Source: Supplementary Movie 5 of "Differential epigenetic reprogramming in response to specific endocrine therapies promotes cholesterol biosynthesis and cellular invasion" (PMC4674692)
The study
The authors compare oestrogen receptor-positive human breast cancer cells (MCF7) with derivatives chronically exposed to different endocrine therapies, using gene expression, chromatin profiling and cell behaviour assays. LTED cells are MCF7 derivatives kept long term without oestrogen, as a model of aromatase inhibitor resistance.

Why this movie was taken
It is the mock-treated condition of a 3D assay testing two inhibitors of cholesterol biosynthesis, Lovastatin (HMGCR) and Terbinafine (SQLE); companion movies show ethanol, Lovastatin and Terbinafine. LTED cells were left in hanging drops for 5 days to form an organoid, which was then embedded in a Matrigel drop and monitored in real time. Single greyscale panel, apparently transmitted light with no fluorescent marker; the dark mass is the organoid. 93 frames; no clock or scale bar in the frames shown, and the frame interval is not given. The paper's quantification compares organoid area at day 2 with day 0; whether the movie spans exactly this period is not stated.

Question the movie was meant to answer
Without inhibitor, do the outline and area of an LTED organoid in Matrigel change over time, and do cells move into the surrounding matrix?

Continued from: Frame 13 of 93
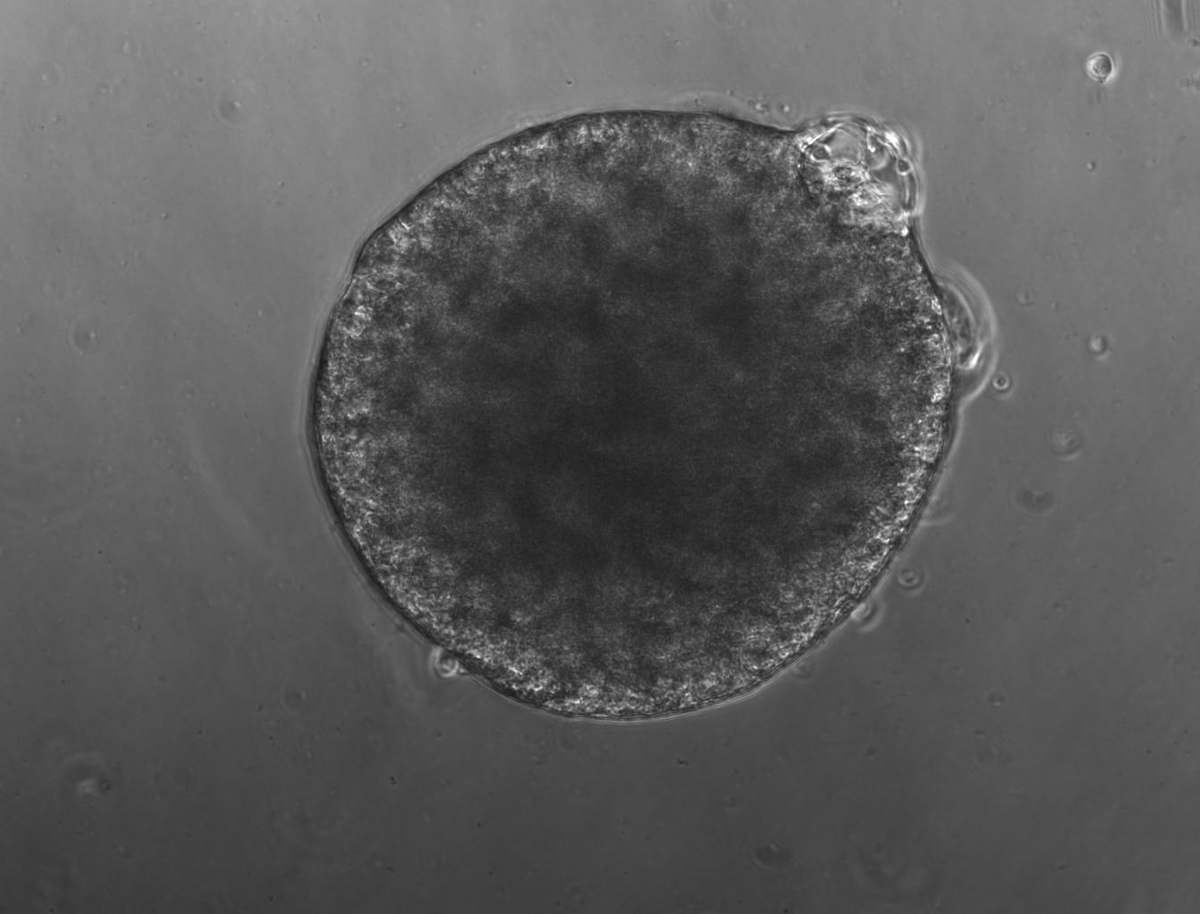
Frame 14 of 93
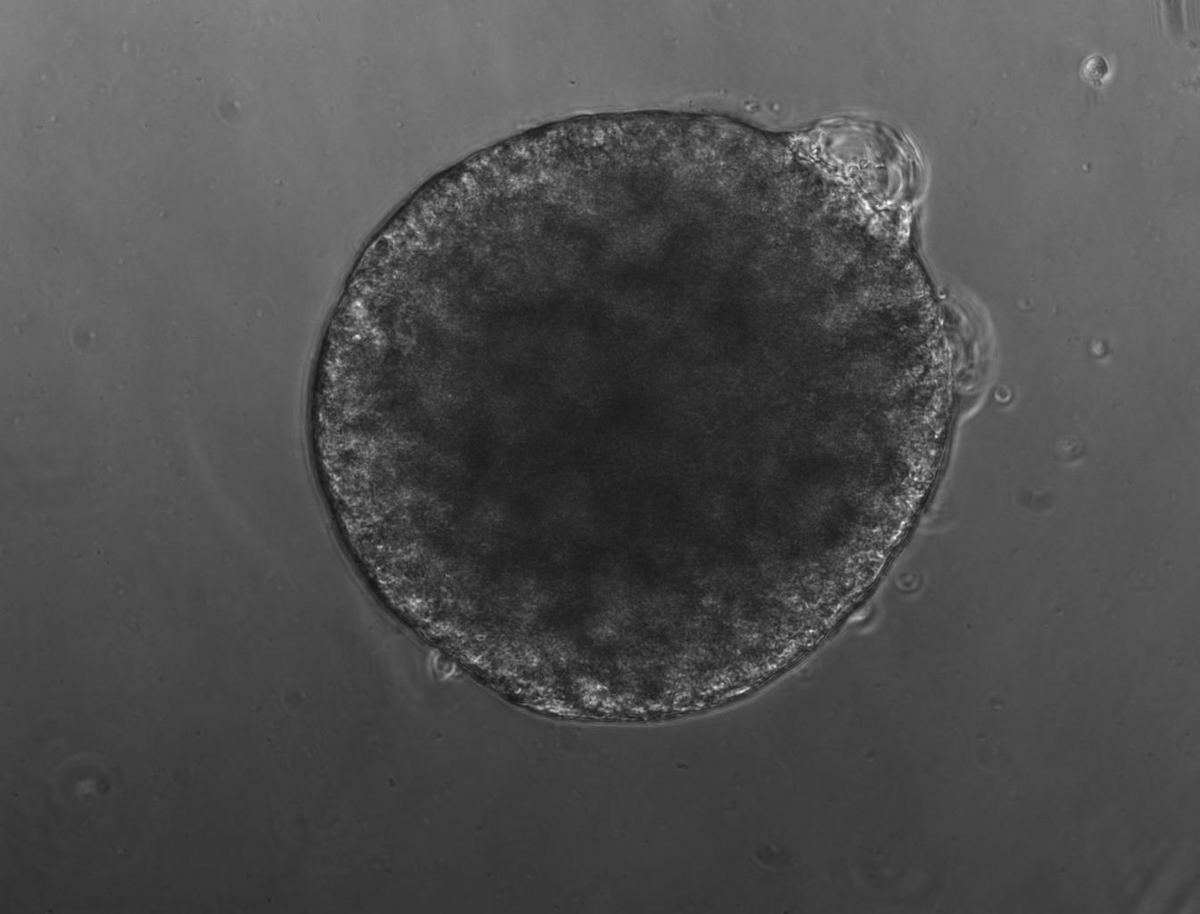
The largest blister reorganises from several pockets into a smoother, more open dome, while the main body's width and height stay within about one per cent. The thin partitions seen earlier are no longer distinct; curved, nested contours now line the outer side, and granular material lies in a flatter layer along the base. The pockets have probably merged as fluid stretched or broke their walls, displacing loose contents, although overlapping membranes or blebs could give the same picture. The right-flank blister persists but blurs, so a focus change may account for some of the apparent loss of internal structure.

Gel bodies beside the right flank again shift downward and slightly outward, but two farther away at the upper right move inward and down. That mixed pattern weakens the earlier idea that blister pushing alone moves the gel; settling or regional strain probably contributes. The dome has no visible tear, and no cells or strands enter the matrix.

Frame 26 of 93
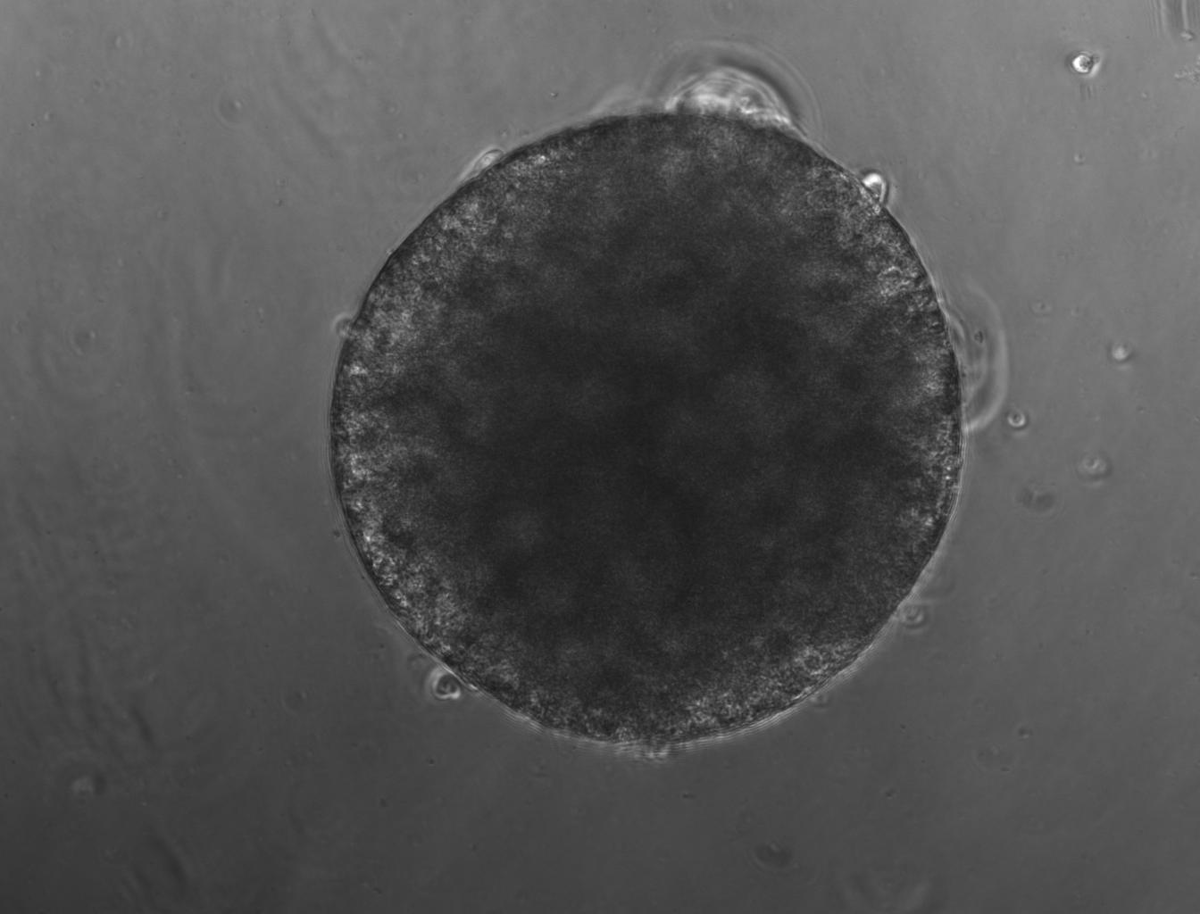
The organoid is rounding up while its surface blisters turn over. Its width falls by one to two per cent and its height grows by about four, so the outline becomes nearly circular with little net change in area. The indentation around the largest blister fills out, as expected if cell adhesion and actomyosin tension act like surface tension on a cohesive tissue.

That blister first balloons into a clear, thin-walled dome, then shrinks over three successive frames to a flat granular stump. It lifts once more as a small dome before dwindling to a bright, rounded body. Stepwise deflation with a brief refill suggests that fluid leaked out through a wall that could still reseal, more than a single burst. Meanwhile, a shallow lift at the top grows into a dome with granular material at its base, and the right-flank blister persists. This supports local filling and emptying.

Gel bodies beside the right flank move outward and downward while left-hand ones stay put; the organoid shifts the same way, so the matrix is probably displaced with it. Two bodies at the upper right instead move inward at first and then partly back out, so the gel there is strained differently. No strands or separated cells advance into the gel.

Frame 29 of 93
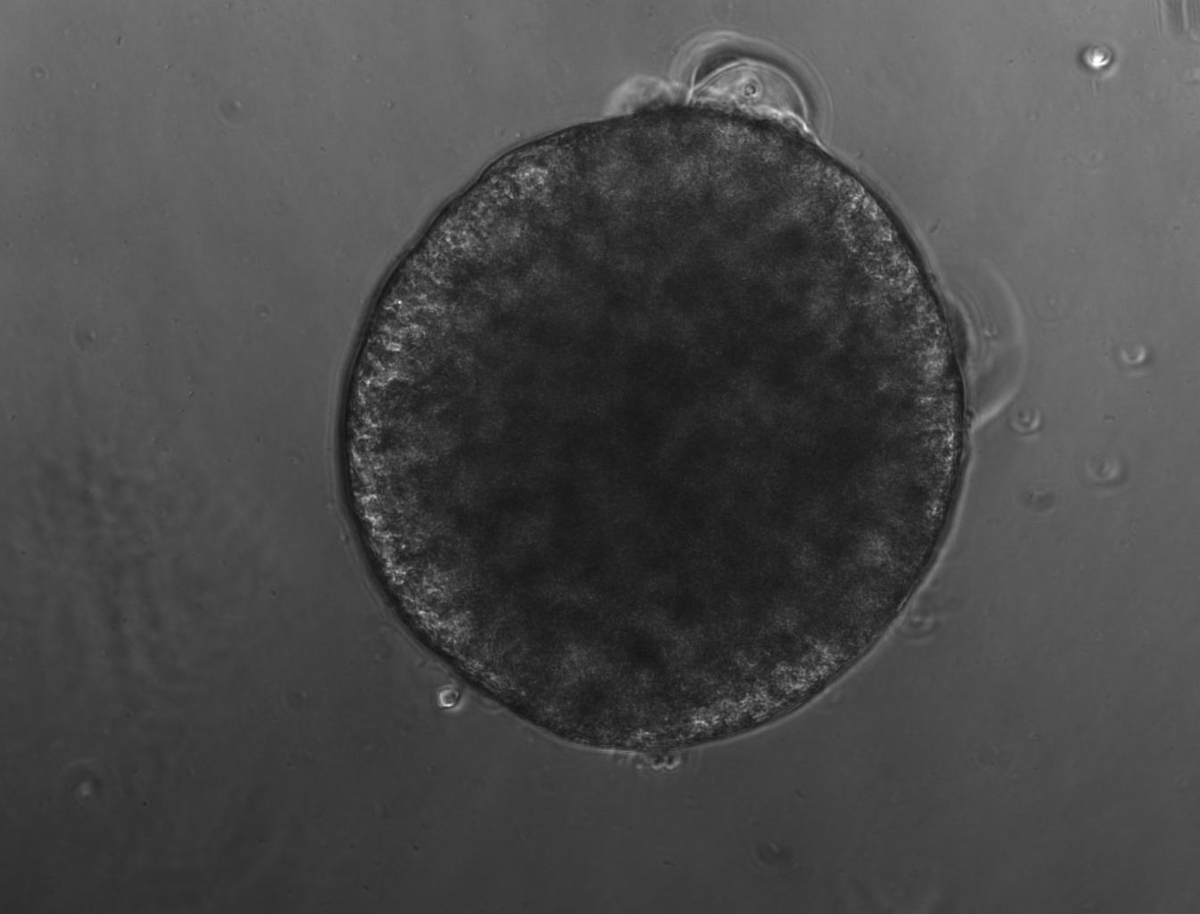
The organoid lengthens only slightly, by about two per cent, mostly at its top, while its width falls by about one per cent at most. Most of that gain comes in the last step, together with a focus change that darkens the rim, so part of both changes may be optical. The main body is now slightly taller than wide, so surface tension alone no longer explains its shape; swelling, growth or uneven gel resistance could add to it.

Fluid probably continues to accumulate under the surface layer at the top. The dome there becomes clearer and taller, with a round body inside that may be a shed cell, and a second, hazier lift rises beside it. The right-flank blister also widens. The small remnant of the earlier largest blister disappears within one frame, perhaps reabsorbed, detached or out of focus.

Gel bodies on the right move outward while left-hand ones stay put, about half of it in the refocused step. The nearest does not move furthest, so blister pressure alone cannot explain this regional strain. The bulges remain rounded, and no cells or strands enter the matrix.

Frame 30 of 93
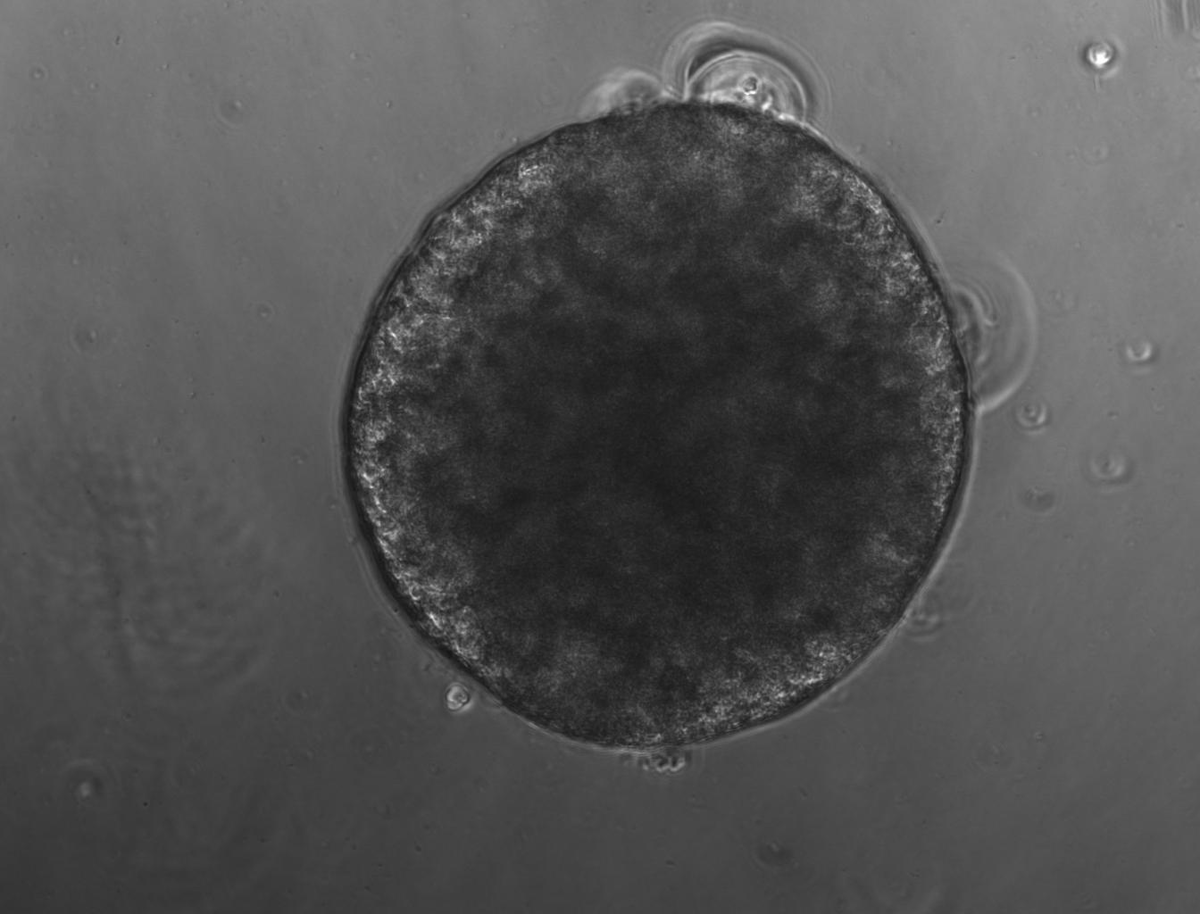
The organoid's overall growth in height pauses while fluid probably keeps collecting beneath its surface layer. The main body keeps its width and height to within about one per cent, but all three blisters change. The hazy lift at the top becomes a clearer rounded dome spreading along the margin. Its larger neighbour rises farther than the body beneath it and now holds several bright round bodies instead of one, probably shed or dying cells, though focus may have revealed some already there. The right-flank blister extends outward, with curved folds inside that could be detached cell membranes or a second wall.

The whole organoid shifts slightly toward its upper right, and nearby right-hand gel bodies move by about the same amount while left-hand ones stay put. The gel there had drifted downward earlier, so this reversal fits a shared displacement of organoid and matrix better than steady blister pushing. The blisters' outer walls stay rounded, and no cells or strands enter the matrix.

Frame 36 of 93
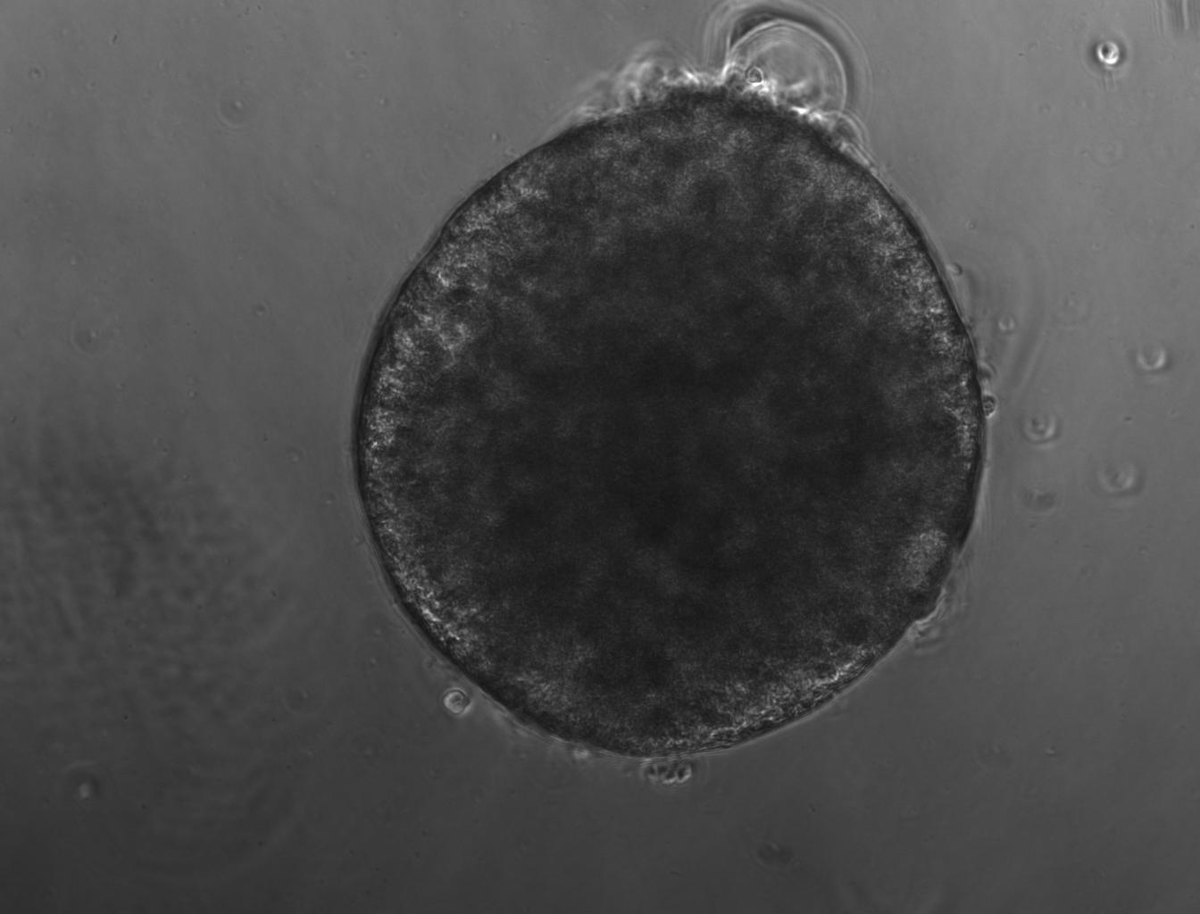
The organoid has resumed elongating, and its upper pole is becoming the most active part of the surface. The main body gains about three per cent in height with almost no change in width, and its smooth top draws into a blunt peak beneath the blisters. Swelling, growth or local weakness of the surface or gel could favour this pole; the frames cannot separate these.

There, the hazy lift breaks stepwise into a ragged band of bright, granular material along the margin, probably loosened or shed cells and collapsed blister wall. The neighbouring dome clears until a round body remains near its base, consistent with fluid entry and displaced contents. The right-flank blister holds its dome, then flattens abruptly to a faint outline, leaving small round bodies at the surface; drainage is likely, though focus may hide some of its wall.

Several right-hand gel bodies move outward and downward while left-hand ones stay put, and the organoid shifts the same way, so they still appear coupled. The top is rougher, but no strand extends into the matrix.

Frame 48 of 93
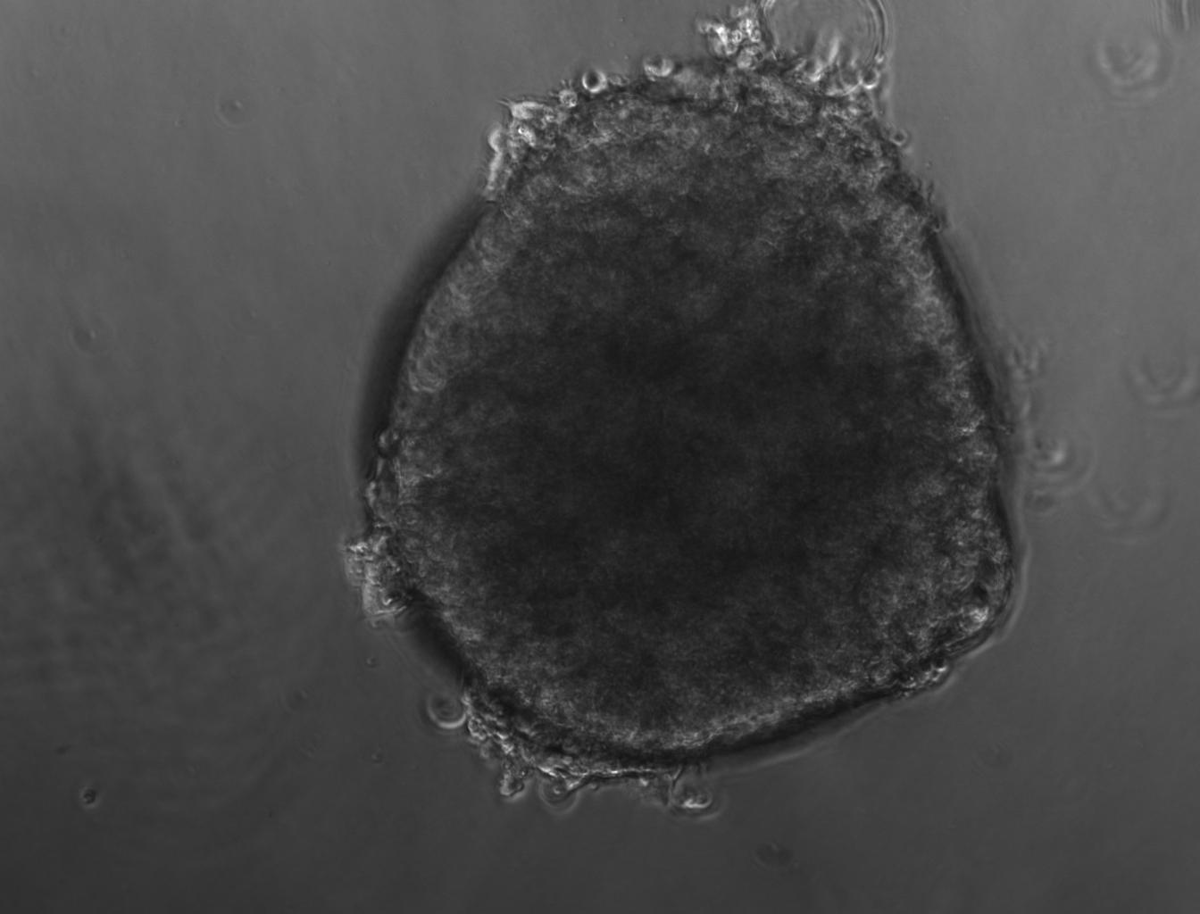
The organoid's margin is changing from a mostly smooth boundary to a rough one, as its surface loosens at several separate sites. Small lifts first appear on the left flank, lower-left margin and upper-left shoulder; most then become granular clusters with rounded, cell-sized bodies, and the lower-right edge later roughens too. Activity is therefore no longer concentrated at the upper pole. Surface cells are probably losing adhesion to neighbours, through outward movement, extrusion or death; rounded shapes alone cannot tell which.

The main body gains about five per cent in height and bulges toward its lower right while its upper part narrows, becoming angular. Uneven surface tension or gel resistance could produce this. Right-hand gel bodies again move outward and downward while left-hand ones stay put. On the left, textured tissue lies inside a smooth dark crescent; it may have pulled away from the gel, but a focus shift could expose out-of-focus rim.

The top blister persists and rises, with bright rounded bodies at its base. Clusters now project beyond the surface, but no long invasive strands are visible.

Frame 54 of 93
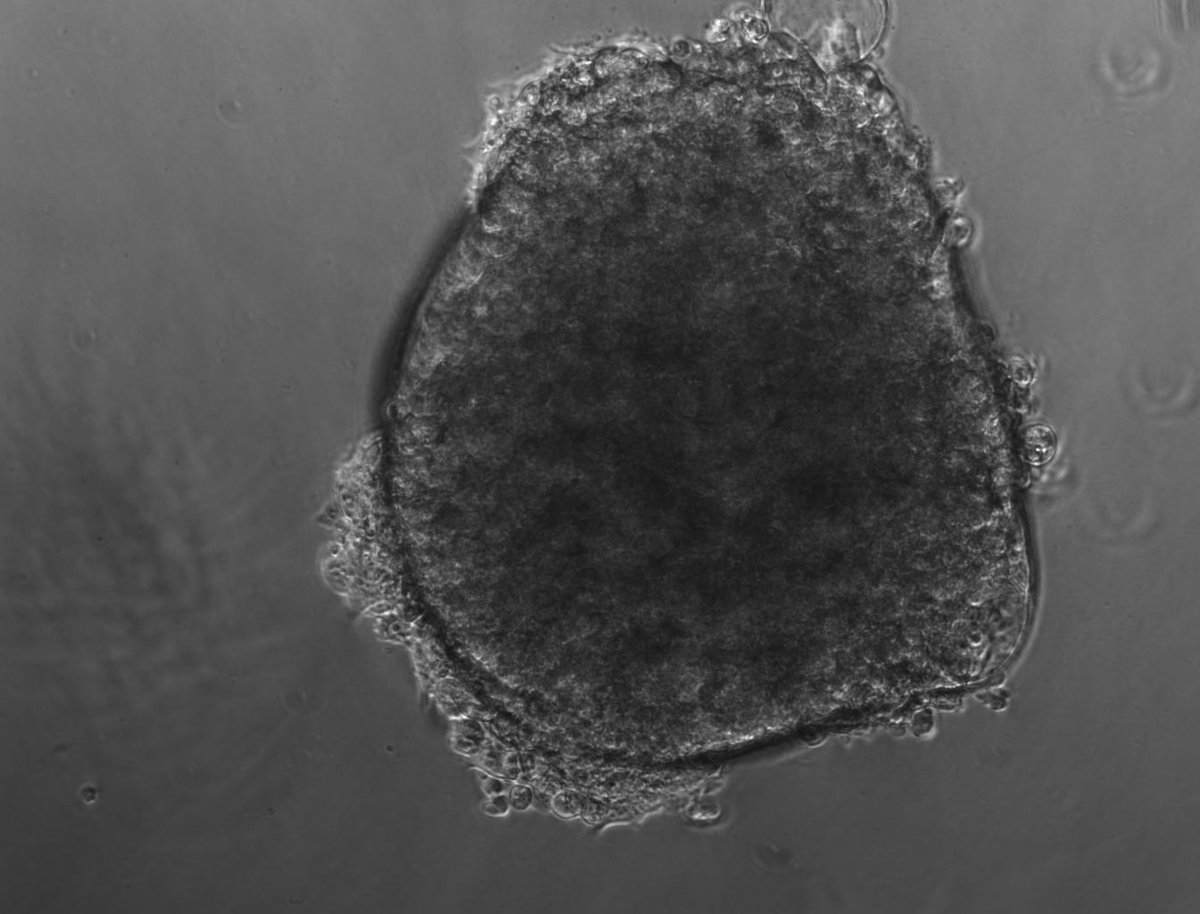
Cells are now emerging as cohesive, multicellular bands rather than as isolated escapees. The left-flank cluster enlarges step by step into a textured cap outside the main body's dark edge, the lower-left cluster spreads until the two nearly join, and the upper-left shoulder becomes part of a cell-rich band across the top. A smooth stretch between them stays closed, so exit is local; cells probably leave where the surface or gel is weakest, then spread along the organoid–Matrigel interface while keeping some cell–cell adhesion.

Short pointed tips at the bottom, left and upper-left edges suggest actin-based protrusion into the gel. With the bands' sustained growth, this favours outward movement over shedding or death alone, though proliferation could contribute. Round bodies on the right flank may be emerging cells or gel bodies brought into focus.

The main body also extends upward and bulges at the lower right. The left crescent narrows and widens with focus, weakening the earlier idea of gel detachment. No long strands are visible.

